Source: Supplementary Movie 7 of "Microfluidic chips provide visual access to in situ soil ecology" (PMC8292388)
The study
The authors bury transparent silicone-and-glass chips with an artificial pore space about 7 µm high in soil, or incubate them with soil in the laboratory, and film the natural organisms and minerals that enter.

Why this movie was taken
It is one of the general observations of soil organisms with their surroundings. The chip was filled with deionized water, buried 10 cm deep in a deciduous grove in Lund, Sweden, and collected after 64 days. Right panel: bright-field microscopy, no fluorescent markers, unidentified wild organisms. Left panel: a drawn key to the view, with chip grey (c), soil brown (s), water blue (w), hyphae orange (h) and microfauna green (m); its colours are not signals. The paper identifies an amoeba in this view. The large round outlines are probably chip pillars (about 100 µm across in the entry area). The printed heading is the authors' label. Scale bar 20 µm. No clock is printed; frame interval and duration are not stated.

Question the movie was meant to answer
How do the organisms behave among the hyphae and soil particles, and what happens to the particles?

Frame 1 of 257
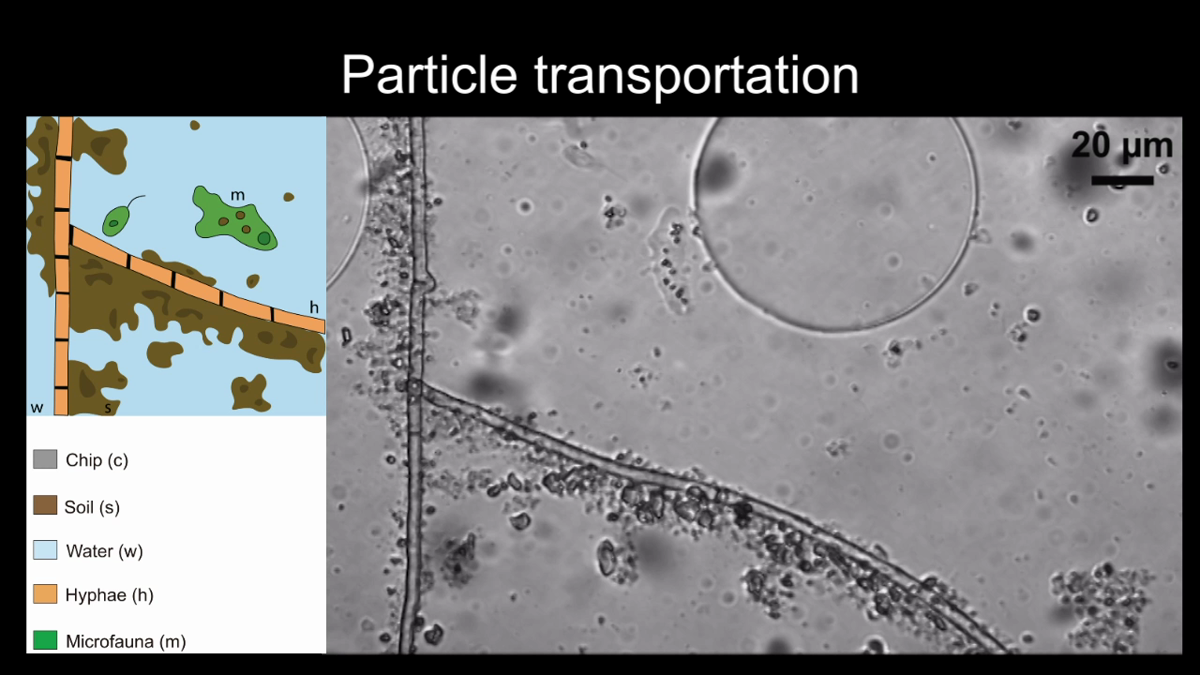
This is a water-filled soil pore in miniature, where a fungus provides the fixed scaffold and single-celled protists move through the gaps. Two hyphae, roughly 4 µm wide, meet at a junction. The upright one has cross-walls, and the small bulge beside one of them resembles a clamp connection, which would make this a basidiomycete. Mineral and organic grains are banked along both hyphae, mostly on one side of each, so the fungus is probably acting as a barrier or sticky surface that retains particles, though the frame cannot show how they got there.

Next to the pillar lies the amoeba, about 35 µm long, with a thin, clear, irregular margin and a row of dark granules within its outline. Amoebae generally crawl by pushing out actin-driven pseudopods while the cell interior flows forward, and they engulf bacteria and other particles into vacuoles. These granules may be swallowed soil grains, food remains or the cell's own inclusions; grains merely stuck to its surface are also possible. A loose group of small grains lies 20 to 30 µm beyond the amoeba's granule-rich end. Nearer the upright hypha, a pale, elongated cell with a fine thread at one end is probably a flagellate, as the key suggests.

The test is whether any grains, inside or outside the amoeba, travel with it, which would make it a carrier of soil particles. A single frame cannot yet show movement.

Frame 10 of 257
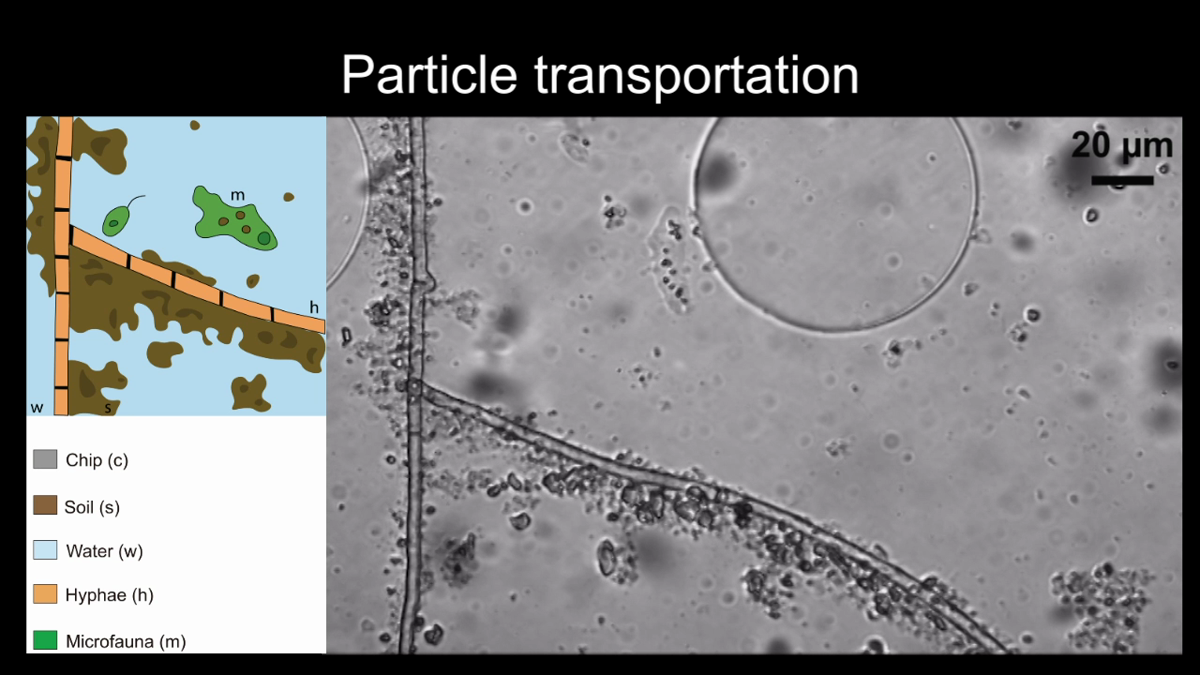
The flagellate backs up while its thread swings sideways, the most obvious activity over this interval. Its pale body slides about 3 µm away from the direction in which the thread pointed at the start, against a small dark grain that stays in place, then holds still. The thread, which first lay roughly along the body axis, lifts toward the amoeba and becomes faint against the background without disappearing. It is therefore probably a flagellum bending at its base, and the cell is repositioning on a surface rather than swimming away. Many soil flagellates glide on surfaces while feeding on bacteria.

Inside the amoeba, some granules nearest its clear end shift by 1 to 2 µm, while the row farther back keeps its spacing and the outline hardly changes. The cytoplasm is therefore probably flowing locally, but any crawling is only a few tenths of a micrometre so far. The grains along the hyphae stay put, so bulk water flow is not carrying them. Particle transport by the amoeba remains untested.

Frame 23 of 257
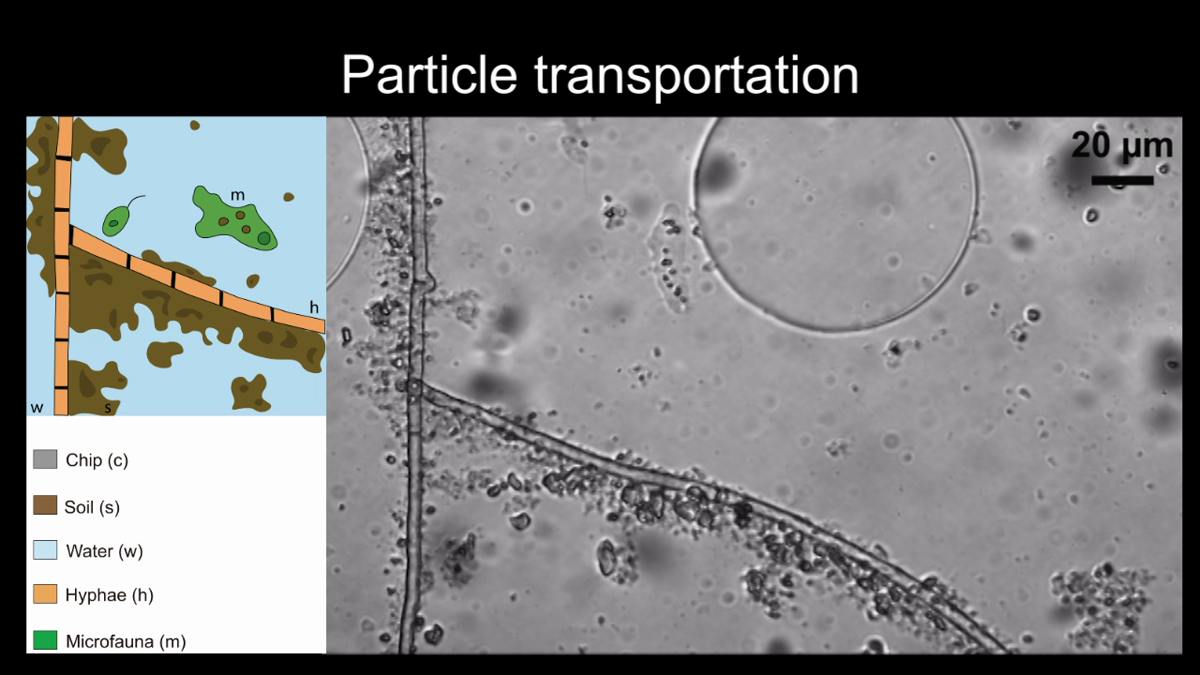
The amoeba begins to creep, with its clear, granule-free end leading along the pillar. That end lies about 1 µm ahead of its starting position, and the granules just behind it move by about 2 µm, one group sideways and another toward the front, while the middle granules stay nearly in place. In other amoebae the clear front is rich in actin filaments (PMC11673790), so this is probably an actin-driven lobe with the nearest cytoplasm flowing after it. Movement at different rates within one outline favours granules held inside the cell over grains resting on the glass, but does not show whether they were swallowed.

The flagellate's body stays beside the same dark grain, but its thread sweeps through a wide angle early in the interval, from pointing sideways toward the amoeba to pointing roughly parallel to the upright hypha. The thread is therefore an actively bending flagellum that re-aims before the body turns. The hyphae and their banked particles remain still. The loose grains behind the amoeba have moved only about half a micrometre, too little to call transport.

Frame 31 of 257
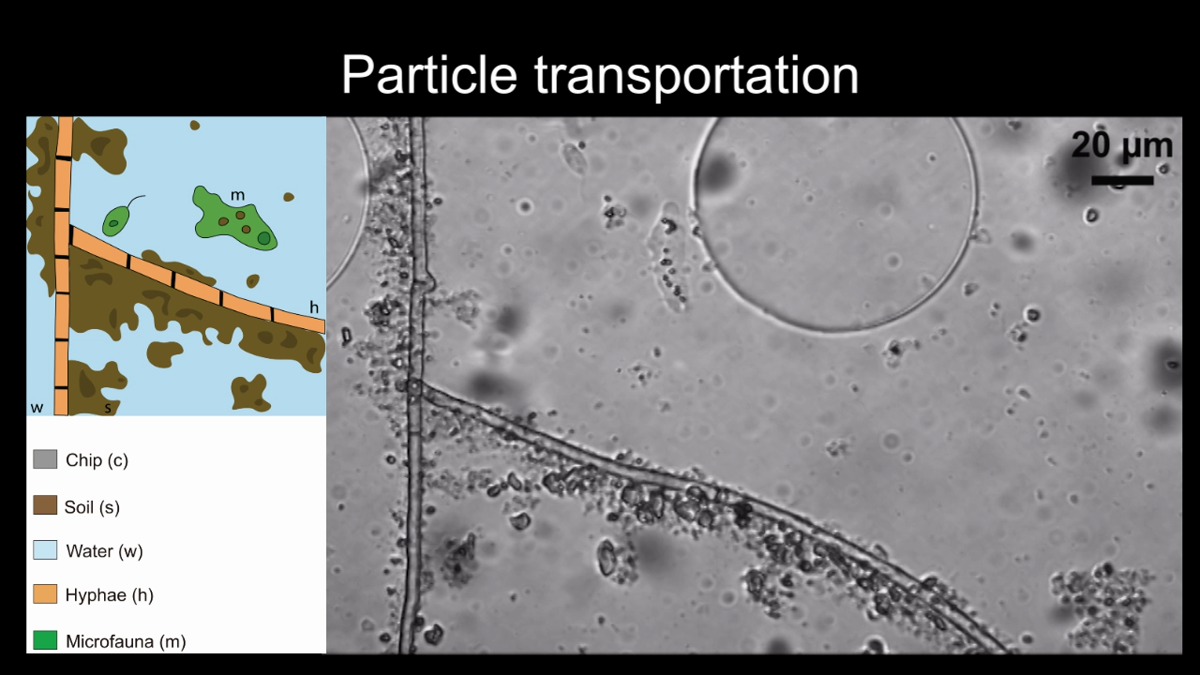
The flagellate's body now turns into line behind the thread that had already swung round, and starts to move that way. It rotates and shifts 2 to 3 µm past the stationary dark grain, while the thread keeps much the same heading and flexes gently. The order, with backing up first, then re-aiming the flagellum, then turning the body, suggests that the flagellum sets the new course. This weakens the idea of a cell anchored at the grain. Whether it fed there cannot be seen.

The amoeba keeps creeping: its clear lobe gains another half micrometre along the pillar, about 1.5 µm since the start. Behind the lobe, one granule moves nearly 2 µm toward the front and joins the others in a hooked cluster, while the middle granules hold their place. Cytoplasm is therefore probably moving into the front of the cell, slowly and locally. The tapered rear end has followed by a little under 1 µm. The hyphae and their grains stay fixed.

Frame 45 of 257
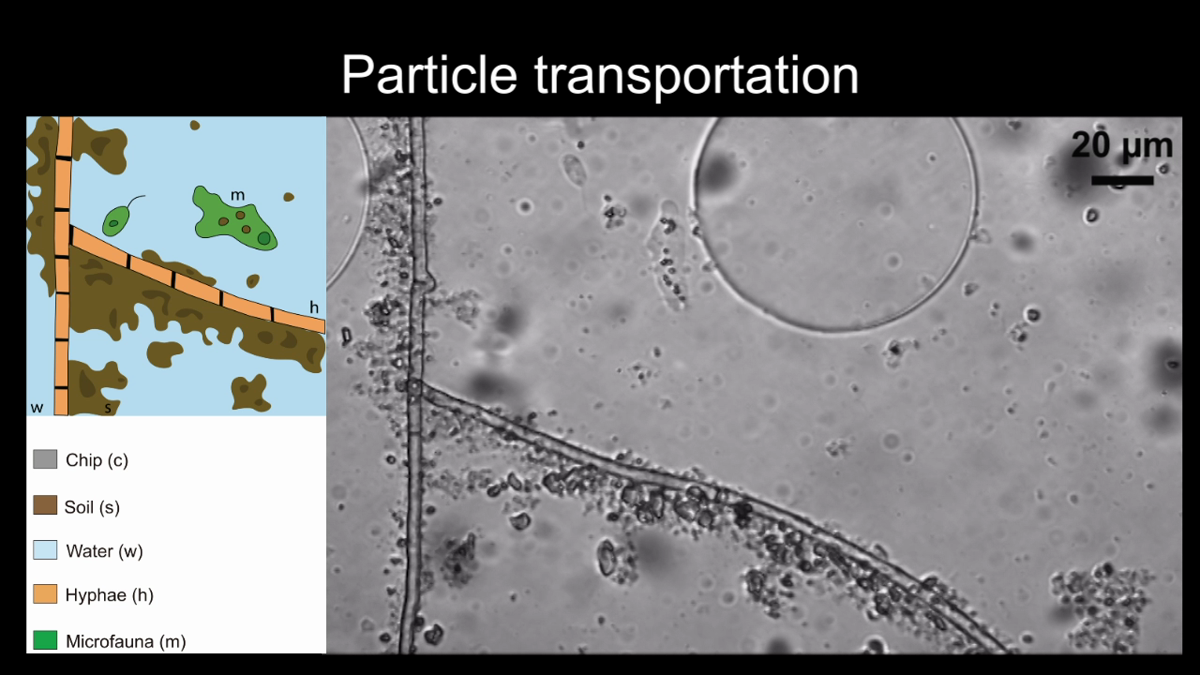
The flagellate now creeps with its thread in front. Its body slides about 4 µm, roughly a third of its length, away from the stationary dark grain, fastest in the middle of the interval and then slowing. It travels along its long axis with little further turning, as in many flagellates that glide over surfaces or pull themselves forward. The slow advance fits surface contact better than free swimming. Its departure from the grain shows that it was not fixed there.

The amoeba also creeps, far more slowly. Its clear lobe is now about 2 µm ahead of its starting position and its tapered rear has drawn in by a little over 1 µm. The loose grains lying behind it, outside the cell, have moved 1 to 1.3 µm in the same general direction, although particles between them and the amoeba have not. This is the first hint that the amoeba pulls external grains after it, perhaps by threads or slime too thin to see. On the far side of the pillar, a third protist about 4 µm long leaves the spot where it had rested.

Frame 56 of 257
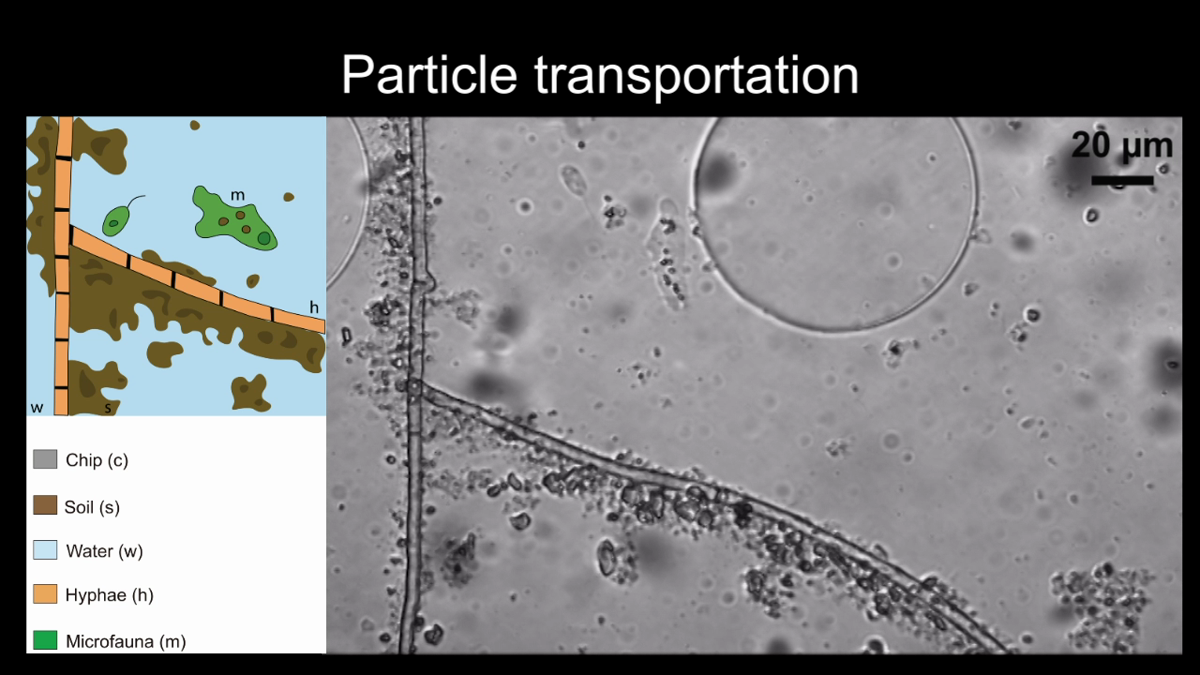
The flagellate keeps creeping in the same direction, which strengthens the reading that it glides over a surface with its thread in front. Its body advances another 3 to 4 µm, about a quarter to a third of its length, in small uneven steps and with little turning. The thread points toward a small cluster of grains lying between the cell and the amoeba. In gliding *Chlamydomonas*, dynein motors coupled to the surface through flagellar membrane proteins pull the cell toward the flagellum's tip (PMC3679542); whether that happens here cannot be seen. The approach may be toward bacteria on the grains, or simply chance, since the cell has not reached them.

The amoeba's clear lobe is now about 2.5 µm ahead of where it started and the rear has followed by 1.6 µm, so the earlier internal shifts belong to slow crawling. The loose grains behind it have come 1.1 to 1.6 µm the same way. The grain cluster near the lobe and the hyphal deposits stay fixed, which argues against a general current. Beyond the pillar, the small third protist darts about 10 µm and stops beside two grains.

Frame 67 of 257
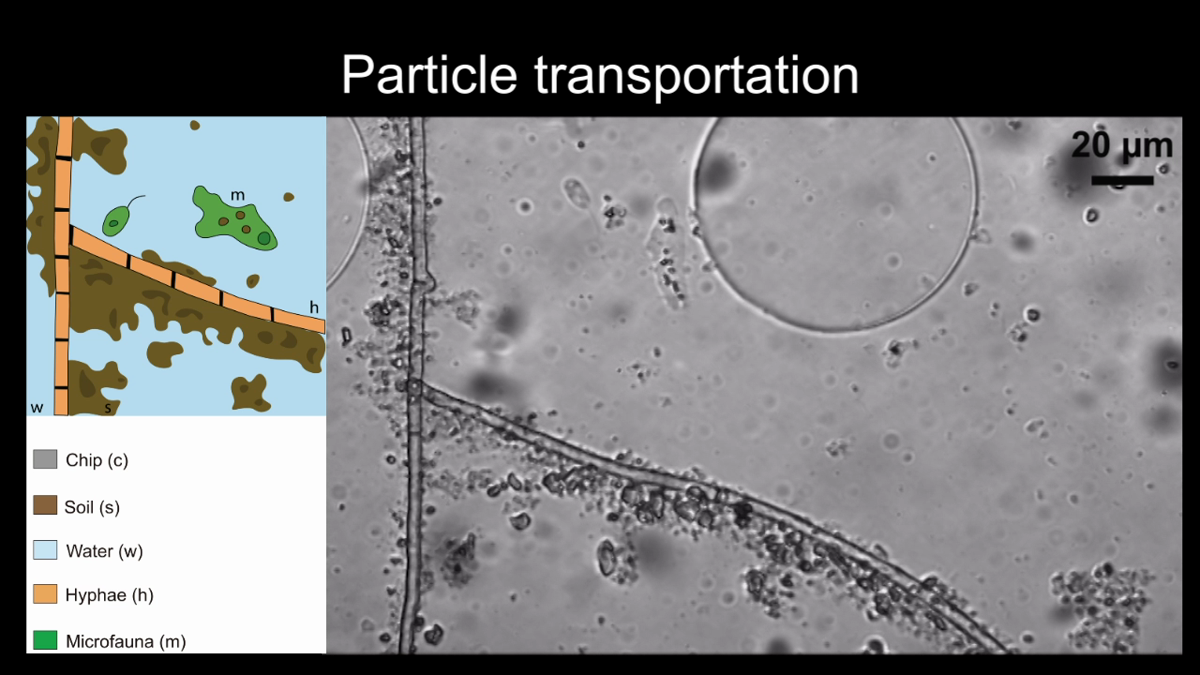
The flagellate keeps gliding with its thread in front, but its course now appears to carry it past the grain cluster rather than onto it. Its body advances about 4 µm, roughly a third of its length, barely moving at first and then creeping faster, with little turning. This stop-and-go progress along the body axis again fits a cell held to a surface and pulled by its flagellum, since free swimming would probably be faster and less steady in direction.

The thread bends gently and extends beside the cluster. This weakens the suggestion of an approach to bacteria on those grains. The flagellum may still be sampling the surface ahead, but no contact or feeding is visible.

The amoeba's clear lobe gains a few tenths of a micrometre, about 3 µm in all, and the granules just behind it rearrange. The rear and the loose external grains behind it move forward by similar small amounts, bringing the grains to 1.3 to 2 µm from where they began. That shared slow motion fits grains being drawn along by the amoeba. The cluster beside the flagellate and the grains along the hyphae do not move.

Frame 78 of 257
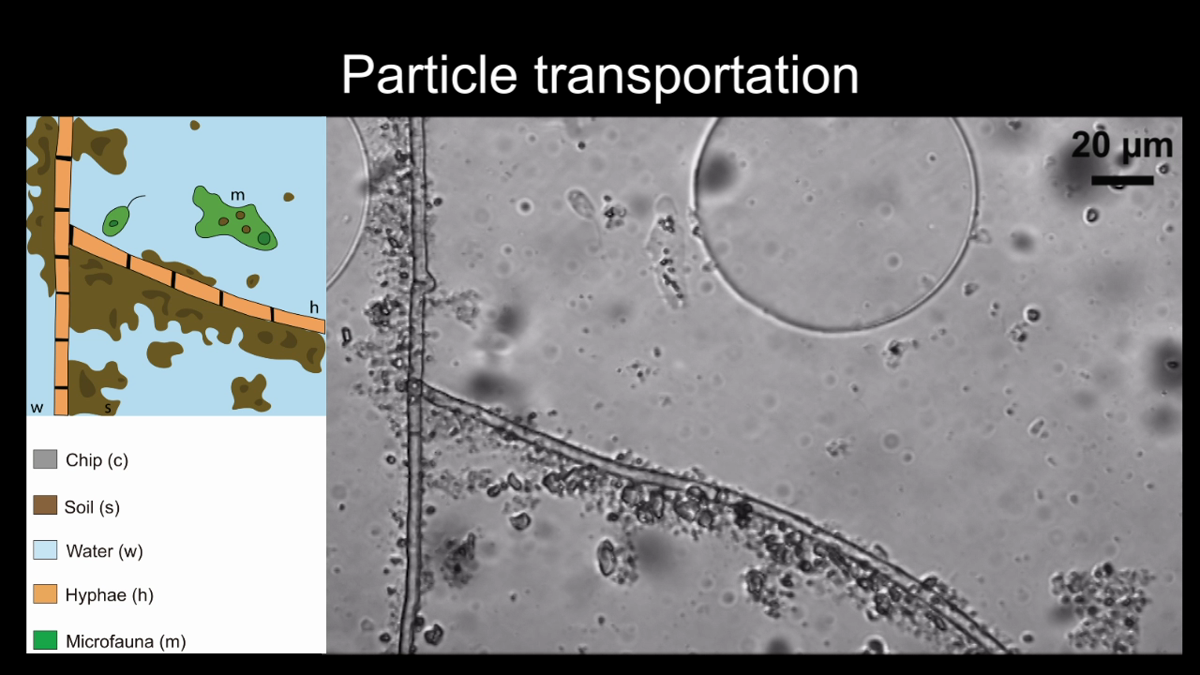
The flagellate glides on past the grain cluster without stopping, which supports last interval's reading that it was bypassing it. Its body advances another 3 to 4 µm along its long axis, now at a fairly even creep instead of stop-and-go, and its front end comes level with the grains, a few micrometres to one side. The thread still leads, curving gently beyond the cluster, and the body follows that line with little turning. This is what a flagellum holding the surface and drawing the cell behind it would produce, though the attachment itself cannot be seen.

The cluster's grains do not shift as the cell comes alongside. Any flow made by a beating flagellum is therefore too weak to move them, or the grains are stuck down.

In the amoeba, the granules behind the clear lobe change their arrangement while the lobe creeps on, now about 3 µm ahead of its start. The loose grains trailing 20 to 30 µm behind its rear have come 1.6 to 2.3 µm in the same direction, close to the 2.1 µm moved by the rear itself, so some physical link between cell and grains is likely.

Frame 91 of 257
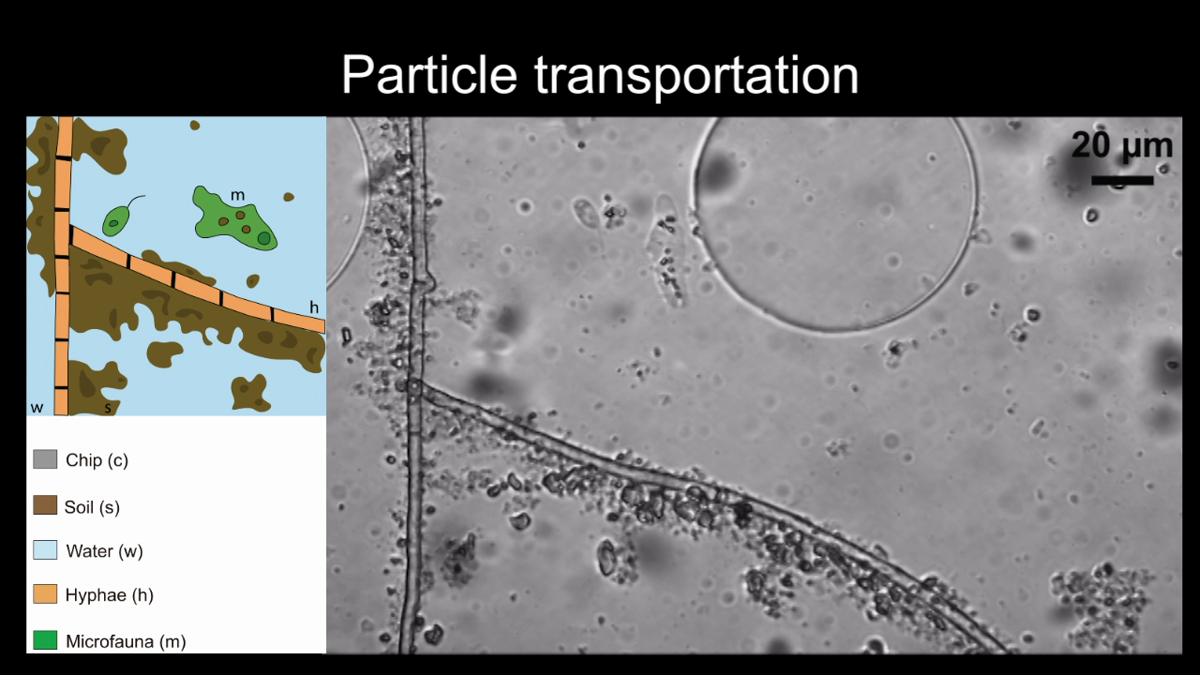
The flagellate keeps creeping on the same course, now with the middle of its body alongside the grain cluster. It advances 3 to 4 µm, a little over a quarter of its length, in small steps and without clear turning, so the cell has neither paused to feed nor changed course. The thread still leads, faint but continuous past the grains. The neighbouring grains do not follow the cell, so even passing this close does not drag them along.

The amoeba's clear lobe lengthens by another half micrometre, and just behind it the uppermost granules regroup, one of them moving 1 to 2 µm. The middle granules stay where they are relative to the glass while those at the rear close up on them. This fits slow forward flow or rear contraction in a crawling cell. The loose grains outside the rear have now followed by 1.9 to 2.6 µm, whereas particles between them and the cell stay fixed. The two protists therefore differ: the flagellate travels fast enough to see but moves no grains, while the slower amoeba appears to bring grains after it.

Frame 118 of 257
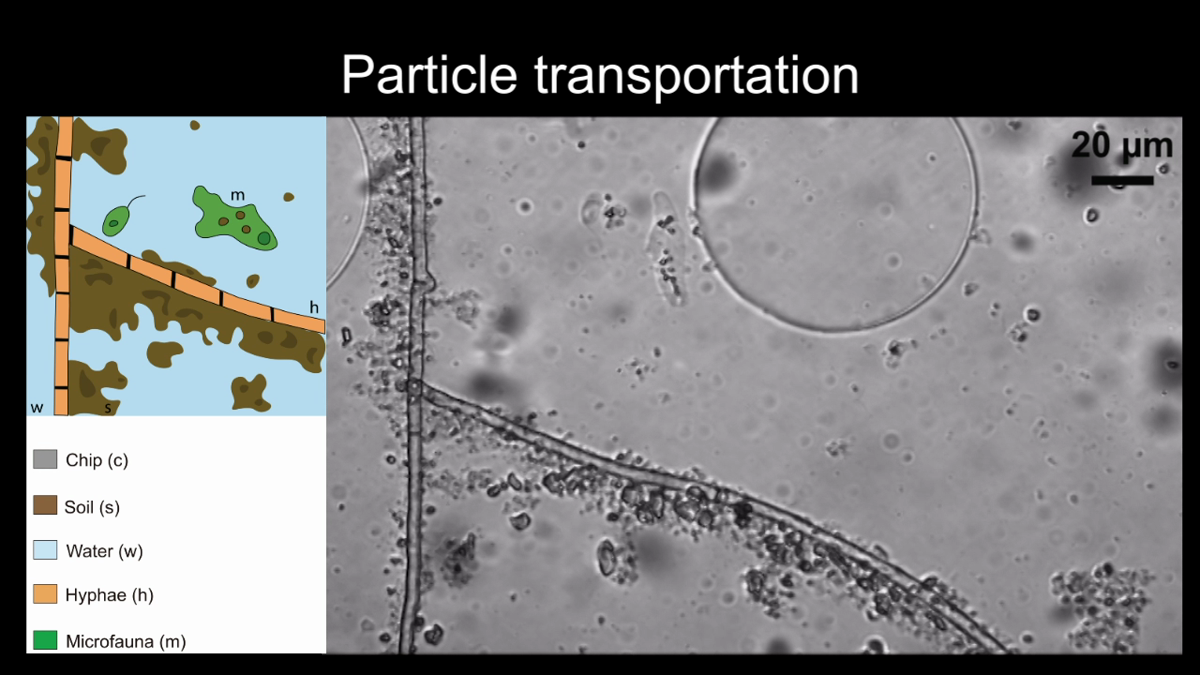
The flagellate stops, backs up and pivots beside the grain cluster. It first creeps 2 to 3 µm farther along its old course, then slides back about 2 µm while standing more upright, and finally swings its rear end, the one without the thread, against the grains. Its oval then looks curved, probably because the cell bends or rolls as it meets them. The thread stays at the opposite end and still points along the old course. The turn therefore moves the flagellar end away from the cluster, which makes feeding a less likely explanation than a back-up-and-turn, though contact with the grains may have helped trigger it. The grains themselves do not clearly move.

The amoeba keeps crawling: its clear lobe gains about 1 µm, making 5 µm since the start, and becomes longer because the rear has followed by only 3 µm. Rear granules crowd toward the middle ones. The loose external grains have now come 2.3 to 3.2 µm in the same direction, so their transport is becoming hard to doubt. The hyphal soil stays fixed. Beyond the pillar, the small third protist returns to its first resting place.

